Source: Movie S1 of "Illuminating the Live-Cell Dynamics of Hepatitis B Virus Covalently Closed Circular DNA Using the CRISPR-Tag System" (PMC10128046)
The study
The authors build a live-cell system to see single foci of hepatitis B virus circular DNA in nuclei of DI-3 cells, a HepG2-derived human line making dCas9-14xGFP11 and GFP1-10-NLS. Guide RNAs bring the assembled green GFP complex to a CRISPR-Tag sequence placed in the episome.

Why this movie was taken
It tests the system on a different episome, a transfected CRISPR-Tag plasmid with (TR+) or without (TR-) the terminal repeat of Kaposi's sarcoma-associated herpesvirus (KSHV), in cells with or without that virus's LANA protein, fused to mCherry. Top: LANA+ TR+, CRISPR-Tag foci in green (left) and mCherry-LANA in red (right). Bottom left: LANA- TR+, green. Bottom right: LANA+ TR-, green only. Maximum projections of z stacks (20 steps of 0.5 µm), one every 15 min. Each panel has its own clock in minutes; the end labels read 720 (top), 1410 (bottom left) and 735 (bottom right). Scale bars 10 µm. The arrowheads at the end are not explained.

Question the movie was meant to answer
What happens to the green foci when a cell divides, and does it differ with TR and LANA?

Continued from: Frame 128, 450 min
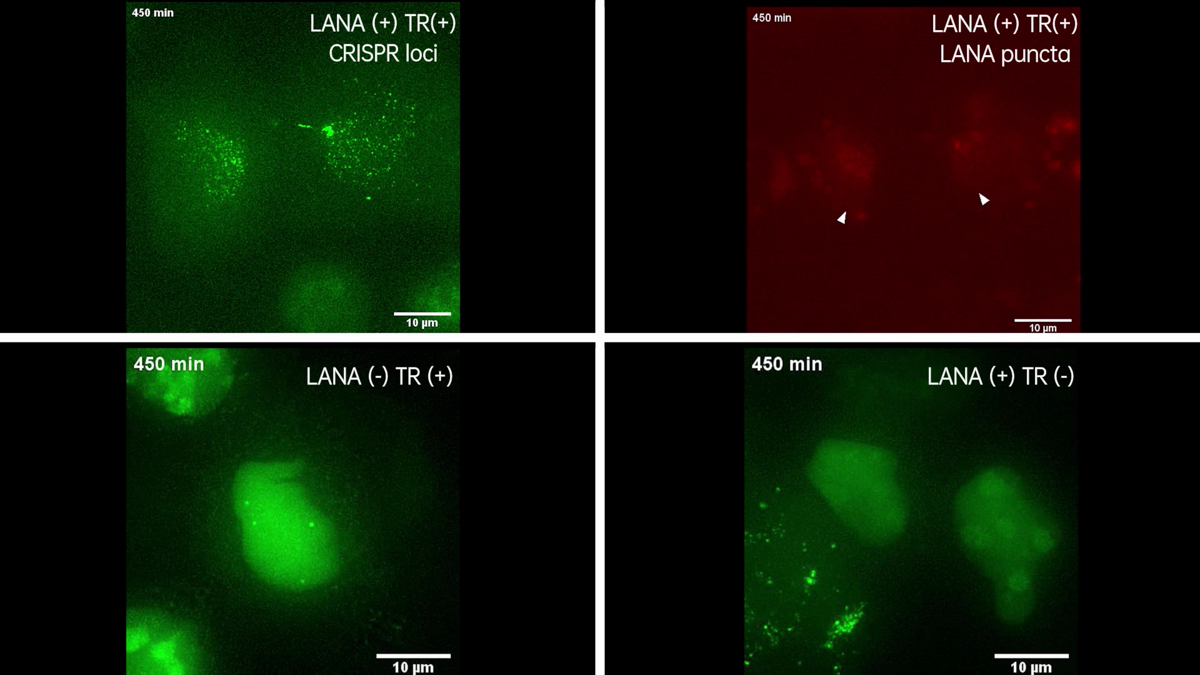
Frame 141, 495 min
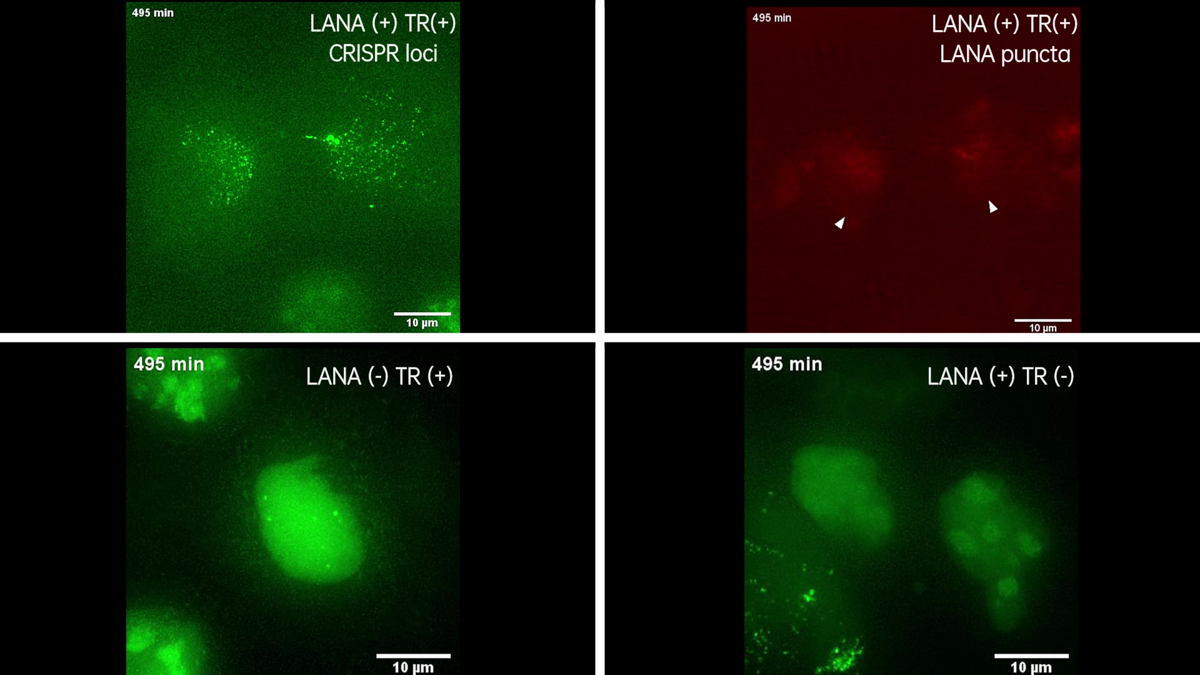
The LANA- TR+ nucleus continues to relax in interphase, and its plasmids hold their places. The body becomes a smoother oval and the folded flap shrinks to a short point, as expected once squeezing eases. Two foci along one margin, one opposite and one near the far end keep nearly the same arrangement as the nucleus shifts by a few micrometres. These plasmids therefore keep their places without LANA, probably because crowded chromatin holds them, but only division will test inheritance.

The LANA+ TR- daughters still show no clear plasmid foci. In one, the round bodies persist and move with the nucleus, including one in its small lobe, which favours stable nuclear structures. Nucleoli remain the likeliest identity, since dCas9-GFP reporters are known to accumulate there (PMC10831063).

Both LANA+ TR+ daughters retain dispersed foci about four hours after mitotic entry. The cluster and streak stay at one daughter's inner edge, and a short LANA streak marks the same aggregate, suggesting a lasting attachment or trapping of LANA-bound DNA there. Elsewhere LANA remains too diffuse to match individual plasmids.

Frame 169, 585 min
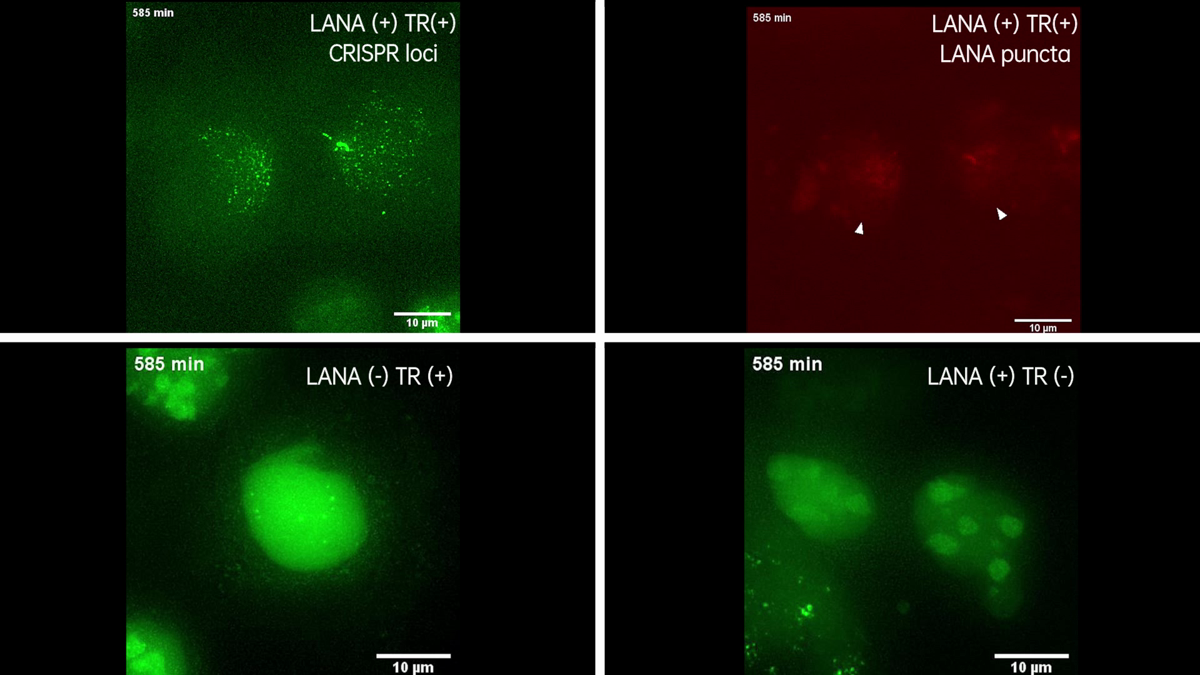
The LANA+ TR- daughters continue rebuilding interphase nuclei without recovering visible plasmids. Round bodies sharpen in one nucleus, and similar ones emerge in its sister from about 540 min. Their later appearance in both nuclei strengthens the case for nucleoli that reform after mitosis and collect reporter, rather than plasmid clusters; no small, sharp foci return in either.

Both LANA+ TR+ daughters still hold dispersed foci more than five hours after mitotic entry, though one field now curves more along the side facing its sister. The bright cluster draws out into a short rod and its streak swings obliquely, no longer pointing straight at the sister, so it is probably not held taut in an intercellular bridge. The short LANA streak coincides with the rod and turns with it, while the outer streak shows no LANA, so LANA-bound DNA probably makes up the core of this aggregate.

The LANA- TR+ nucleus rounds up, its flap reduced to a small point. It keeps several foci, fainter against the haze, but has not entered mitosis: the reporter remains nuclear.

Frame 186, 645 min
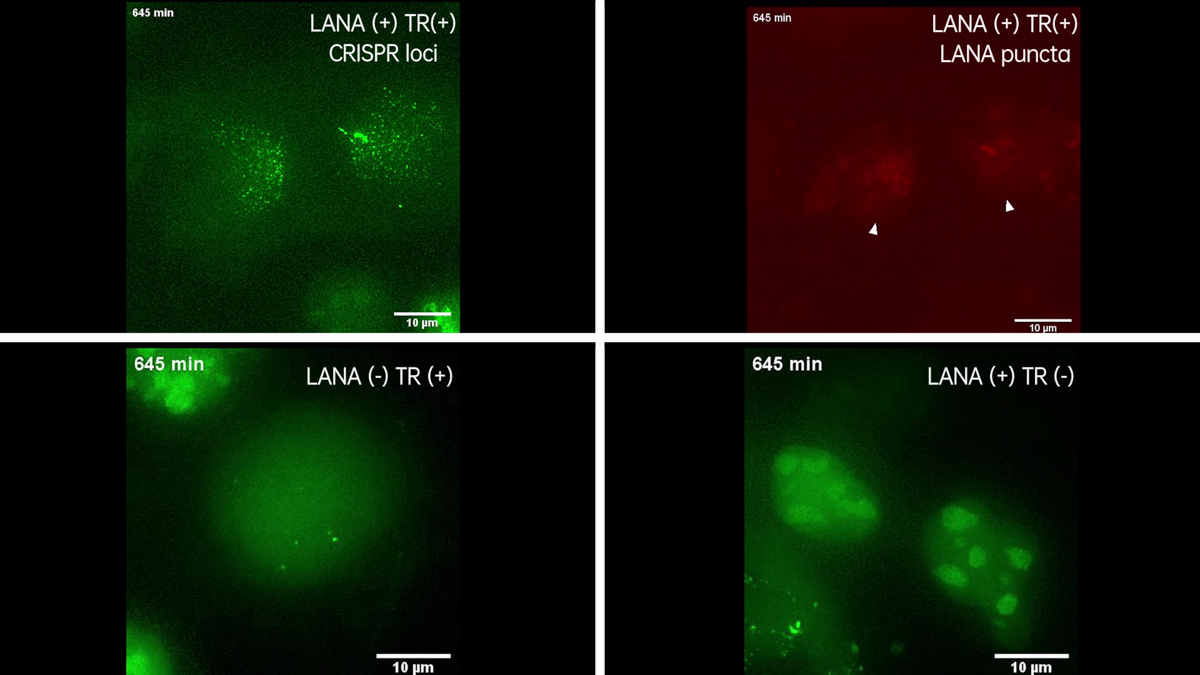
The LANA- TR+ cell finally enters mitosis, putting TR plasmids to the test without LANA. Its nucleus first absorbs the remaining flap by 630 min. Between 630 and 645 min the NLS reporter then spills from a bright nucleus about 17 µm wide into a dimmer, round area about 23 µm across, as expected for envelope breakdown in a rounded cell. About five foci stand out against the thinner haze: four scattered on one side, including the brightest, and a faint one opposite. They have not gathered into a band as the LANA+ TR+ foci did. That fits plasmids without a chromosome tether, but the cell may still be in early prometaphase, and so few foci could not fill a plate.

Both LANA+ TR+ daughters keep their dispersed foci and the rod-and-streak aggregate, with the LANA streak still on the rod. Round bodies are now distinct in both LANA+ TR- daughter nuclei, supporting nucleoli, and no sharp foci return.

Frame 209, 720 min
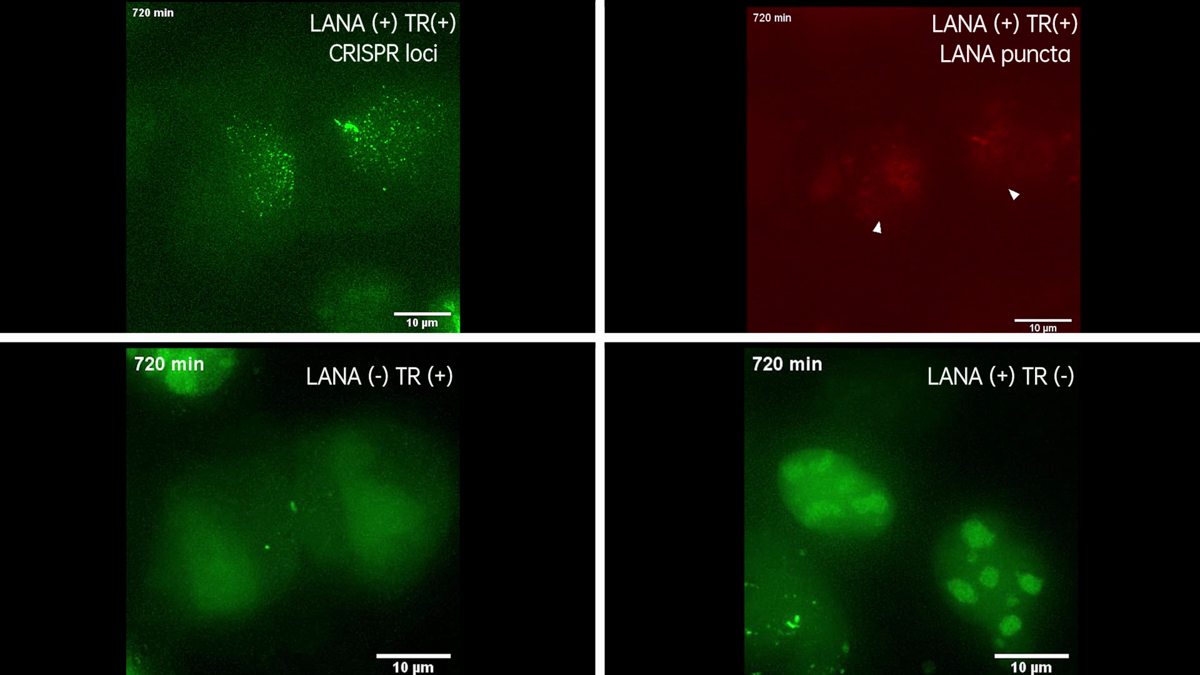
The LANA- TR+ cell divides and leaves its clearest plasmids outside the rebuilt nuclei, so TR alone does not secure inheritance. During mitosis the foci change arrangement between 15-min frames and never align into a band, which strengthens the case for untethered plasmids drifting in cytoplasm. Between 675 and 690 min the cell splits into two rounded daughters, with one focus near the inner edge of one, two fainter foci in its sister, and an elongated signal between them. By 720 min the NLS reporter reconcentrates in both daughters as nuclear import resumes. The bright focus lies outside this patch, and the sister's foci are no longer clear. The elongated signal stays at the junction and brightens from 690 to 720 min. Reporter gathering at the midbody is its likeliest source, since the dividing LANA+ TR- cell showed a fainter signal of the same shape at the same place, but plasmid trapped in the bridge is not excluded.

Both LANA+ TR+ daughters keep their many foci to the end of their clock, over seven hours after mitotic entry. The LANA+ TR- daughters regain none. Retention here accompanies LANA and TR together, though each condition shows only one division.

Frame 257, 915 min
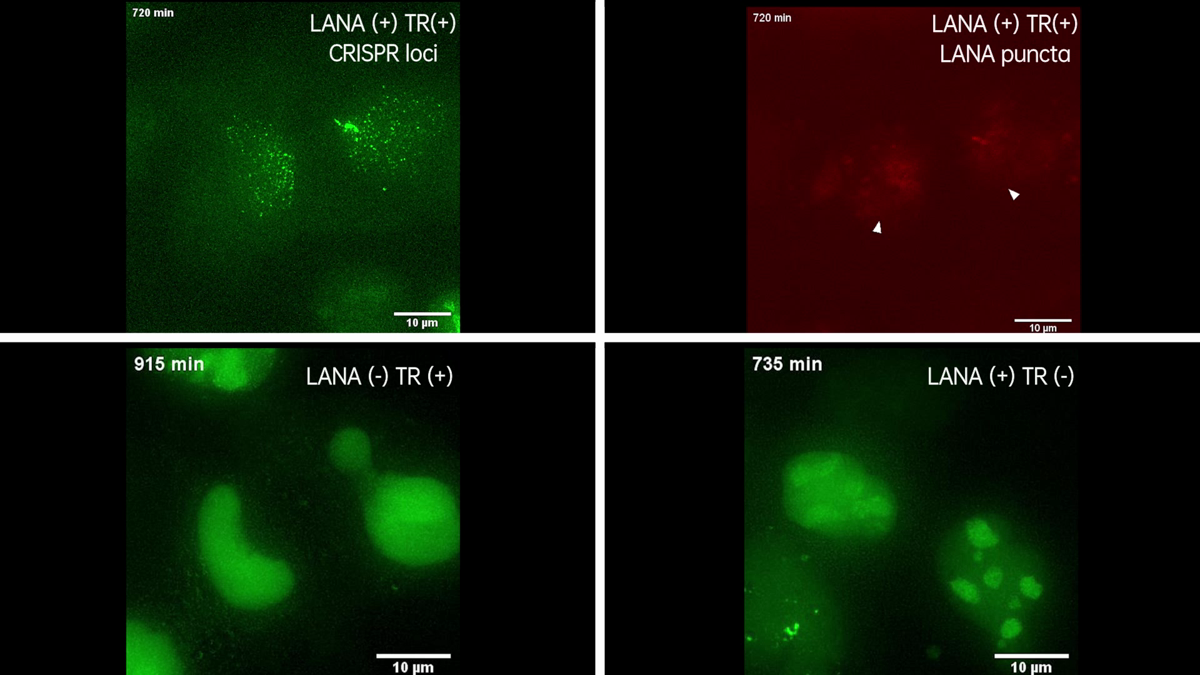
Both LANA- TR+ daughters restore nuclear import, but neither recovers visible plasmids, extending the evidence that TR without LANA does not secure inheritance. By 750 min the NLS reporter has drained from the cytoplasm into sharply bounded nuclei. Through 915 min these stay smooth inside, without the foci their mother showed. Their haze is no stronger than hers was, and her foci stood out clearly against it, so only much dimmer plasmids could be hidden.

The bright cytoplasmic focus fades sharply at 735 min and is gone by 750, and the elongated junction signal disappears between 765 and 795 min. Plasmid breakdown or dCas9 complex leaving the DNA could explain the first; midbody disassembly is the simpler explanation for the second. Transfected plasmids are also known to be enclosed in cytoplasmic membrane compartments, some after leaving the nucleus (PMC10559310), but nothing here reports that. The faint cytoplasmic specks that follow cannot be identified as plasmid.

One daughter nucleus lengthens into a crescent. Its sister keeps a dimmer, import-competent satellite about 5 µm wide, linked by a faint neck: probably a nuclear lobe, or a micronucleus from missegregated chromosomes.

The other conditions have reached the end of their recordings, so they add nothing further.

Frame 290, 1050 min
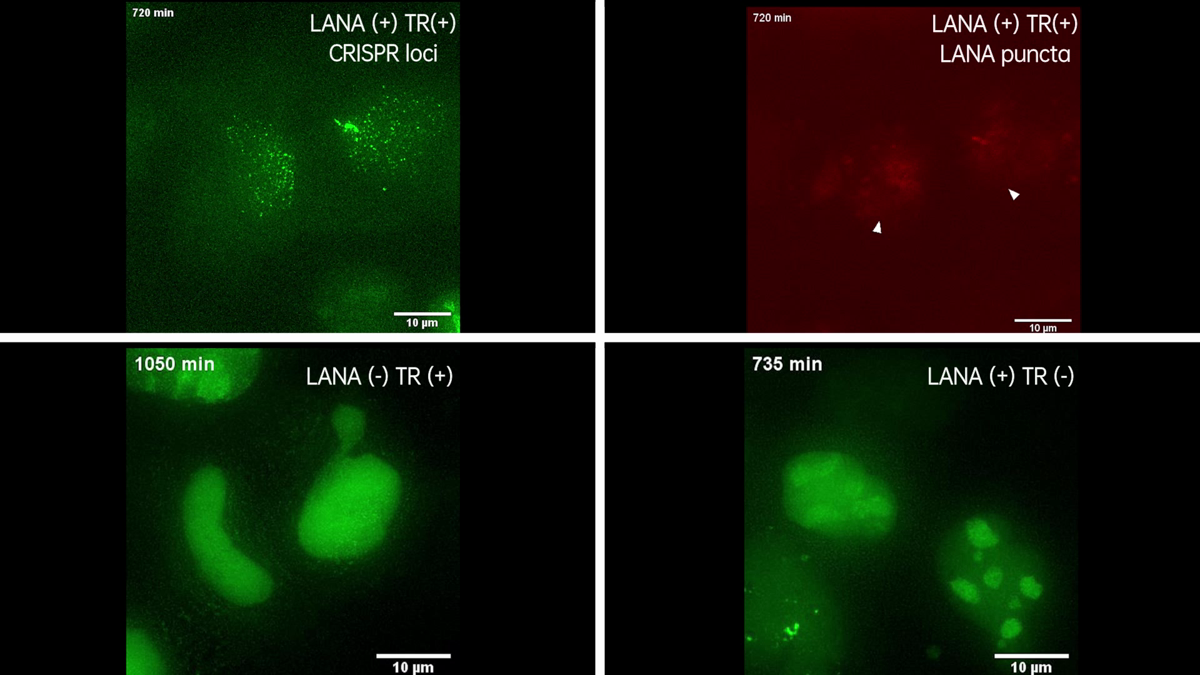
The LANA- TR+ daughters stay in interphase and still recover no clear plasmid foci about six hours after dividing. Nuclear import remains intact in both, so lost import does not explain the absence, though strong unbound reporter could mask dim foci. Fine cytoplasmic specks persist, but nothing links them to the lost plasmids.

The main change is mechanical. One daughter nucleus moves roughly 9 µm toward its sister and becomes a slanted oval, while its satellite shifts much less. The satellite changes from a sphere to a smaller teardrop, and the neck narrows to a tapered stalk that keeps pointing at the nucleus. This coupled deformation favours a tethered nuclear lobe over the free micronucleus I considered earlier. The neck may be a nuclear-envelope extension or contain stretched chromatin, but without a DNA or envelope marker its contents and continuity remain unproven. The sister's crescent opens slightly, probably as local squeezing changes.

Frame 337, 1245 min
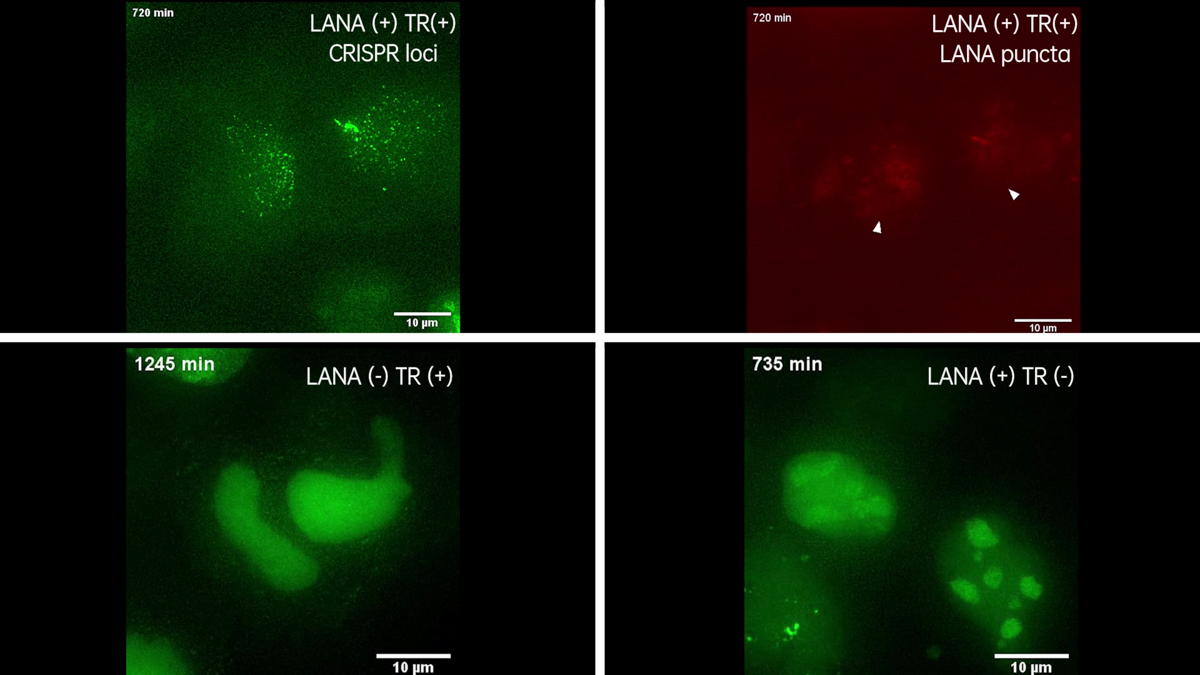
The LANA- TR+ daughter draws its satellite back into one nuclear outline. This strongly favours a tethered lobe over a separate micronucleus. The thin stalk thickens by 1080-1110 min, and by 1140 min it forms a broad arm that stays joined to the nucleus through 1245 min. The arm is dimmer, probably because it is thinner in depth, and a gradual rise in NLS reporter toward the body suggests shared nucleoplasm. Stretched chromatin relaxing or easing cytoskeletal tension could widen the neck, though membrane fusion or simple overlap in projection is not excluded.

The nucleus meanwhile turns and tapers toward this arm as the sister nucleus straightens, and the gap between them narrows to a few micrometres, mostly by 1140 min. Both remain in interphase.

Neither daughter recovers a clear plasmid focus about nine hours after dividing. A neighbouring nucleus still shows bright speckles over its own haze, so wholesale reporter failure is unlikely, although dim plasmids could still be masked.

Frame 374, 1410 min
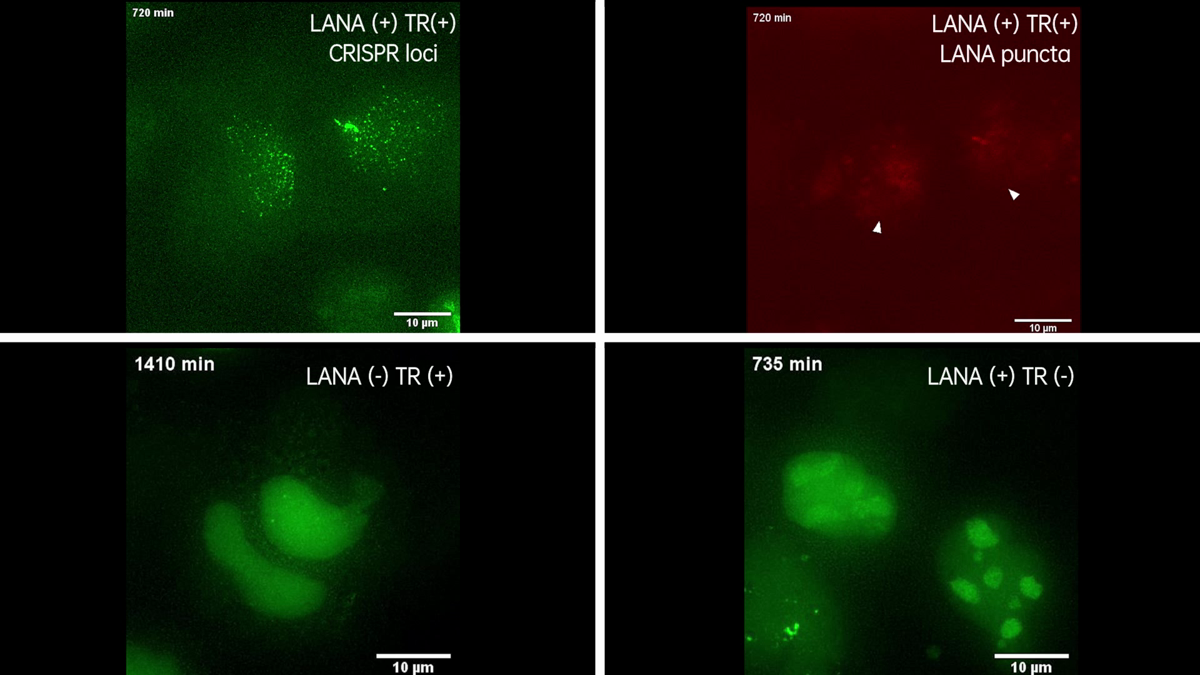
The LANA- TR+ daughter retracts most of its nuclear arm while both daughters stay in interphase. The arm dims and narrows from about 1275 min, then shortens from roughly 9 µm to a faint stub of about 4 µm, mostly after 1350 min. Relaxing tension or nucleoplasm draining into the body could explain this. However, its persistent dimness leaves open a poorly importing micronucleus pressed against the nucleus, so my earlier "strongly favours" a tethered lobe was too firm. The main nucleus loses its taper, turns and rounds into a bean shape, while its sister bends around it, as expected for two nuclei crowded together.

About 12 hours after division, neither daughter regains the mother's set of bright foci. Two small foci do appear over the rounder nucleus at 1380 min: one stays in place through 1410 min, and the other is lost at 1395 and back at 1410. They are roughly half as strong as her brightest, and persistence over half an hour makes plain noise unlikely. They could be a plasmid or two retained or re-entering the nucleus, or cytoplasmic specks overlapping in projection.

Across these single divisions, only LANA and TR together accompany robust inheritance of many foci. That fits chromosome tethering, but replicate divisions and a chromosome marker would be needed to prove it.

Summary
Plasmids have no centromere, so at mitosis they must ride on chromosomes or risk being left in the cytoplasm. LANA is known to bridge TR DNA to nucleosomes (PMC4982378). In interphase, foci in all three conditions mostly moved with their nuclei, even during strong deformation, so chromatin crowding probably confines them without LANA-TR, though the TR- foci shifted more. In the LANA+ TR+ nucleus, nearly all of about a dozen LANA puncta sat on plasmid foci, out of roughly 100.

Envelope breakdown, seen as NLS reporter spilling out, tested them. In the LANA+ TR+ cell (255-270 min), dozens of foci gathered into a plate by 285, split into parallel bands at 300 and entered two daughters by 315, with LANA following the same pattern. They dispersed as puncta, about as many in the two daughters together as in the mother, and persisted to 720. The LANA+ TR- cell lost its envelope at 195-210 min and divided by 255; its one visible focus lay peripherally, then between the daughters, whose nuclei regained none. The LANA- TR+ cell entered mitosis at 630-645 and divided by 690. Its few foci never aligned; by 720 the clearest lay outside the re-forming nuclei, then vanished. Its daughters showed no clear foci until 1380, when two small ambiguous ones appeared over one nucleus.

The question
With LANA and TR together, foci segregate like chromosomes and reach both daughters (270-315 min, still present at 450 and 720). Without TR (225-300 min) or without LANA (645-750 min), the few visible foci do not align and are not clearly recovered in daughter nuclei.

The movie answers what happens in these cells fairly clearly, but the dependence on LANA and TR only partly. Each condition shows one division, and the controls began with few foci over strong haze, while the LANA+ TR+ daughters have little haze to hide theirs. Haze alone does not explain the missing foci in the LANA- daughters, whose nuclei are no brighter than their mother's. Chromosomes are unlabelled. LANA coincides with plasmid at about one focus in ten before division and at a few bright sites afterwards; on the remaining foci it is too faint or diffuse to tell. A double-negative control is absent.

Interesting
1. LANA+ TR+ daughters show no clear nuclear reconcentration of NLS reporter even at 720 min, although the cytoplasmic haze fades, whereas the other daughters recover within about an hour. Plasmids may absorb free reporter, or nuclear reassembly or import may be impaired, leaving foci on chromatin without a normal nucleus. The difference is clear, the cause uncertain. Test with lamin and DNA markers plus an independent NLS cargo.

2. A bright cluster lags at division without visible LANA, gains a LANA punctum at 345 min, and persists as a rod and streak at one daughter's edge, with LANA on the rod. It could be concatenated or aggregated plasmid, or trapped bridge DNA. Persistence and LANA coincidence are clear; composition is a guess. Test with DNA FISH and bridge markers.

3. Elongated reporter signals appear at the junction of both control pairs, brightest in the LANA- TR+ pair (690-765 min), and a faint spot lies between the LANA+ TR+ daughters. Midbody-bound reporter is likelier than trapped plasmid (moderate confidence) and could be miscounted as a lost plasmid. Test with a midbody marker and a no-guide control.

4. Round bodies emerge in both LANA+ TR- daughter nuclei and sharpen by 720 min. They are probably nucleoli collecting reporter (moderate confidence), as dCas9-GFP is known to do (PMC10831063), which could create false foci or deplete free complex. Test with fibrillarin or nucleophosmin staining and a no-guide control.

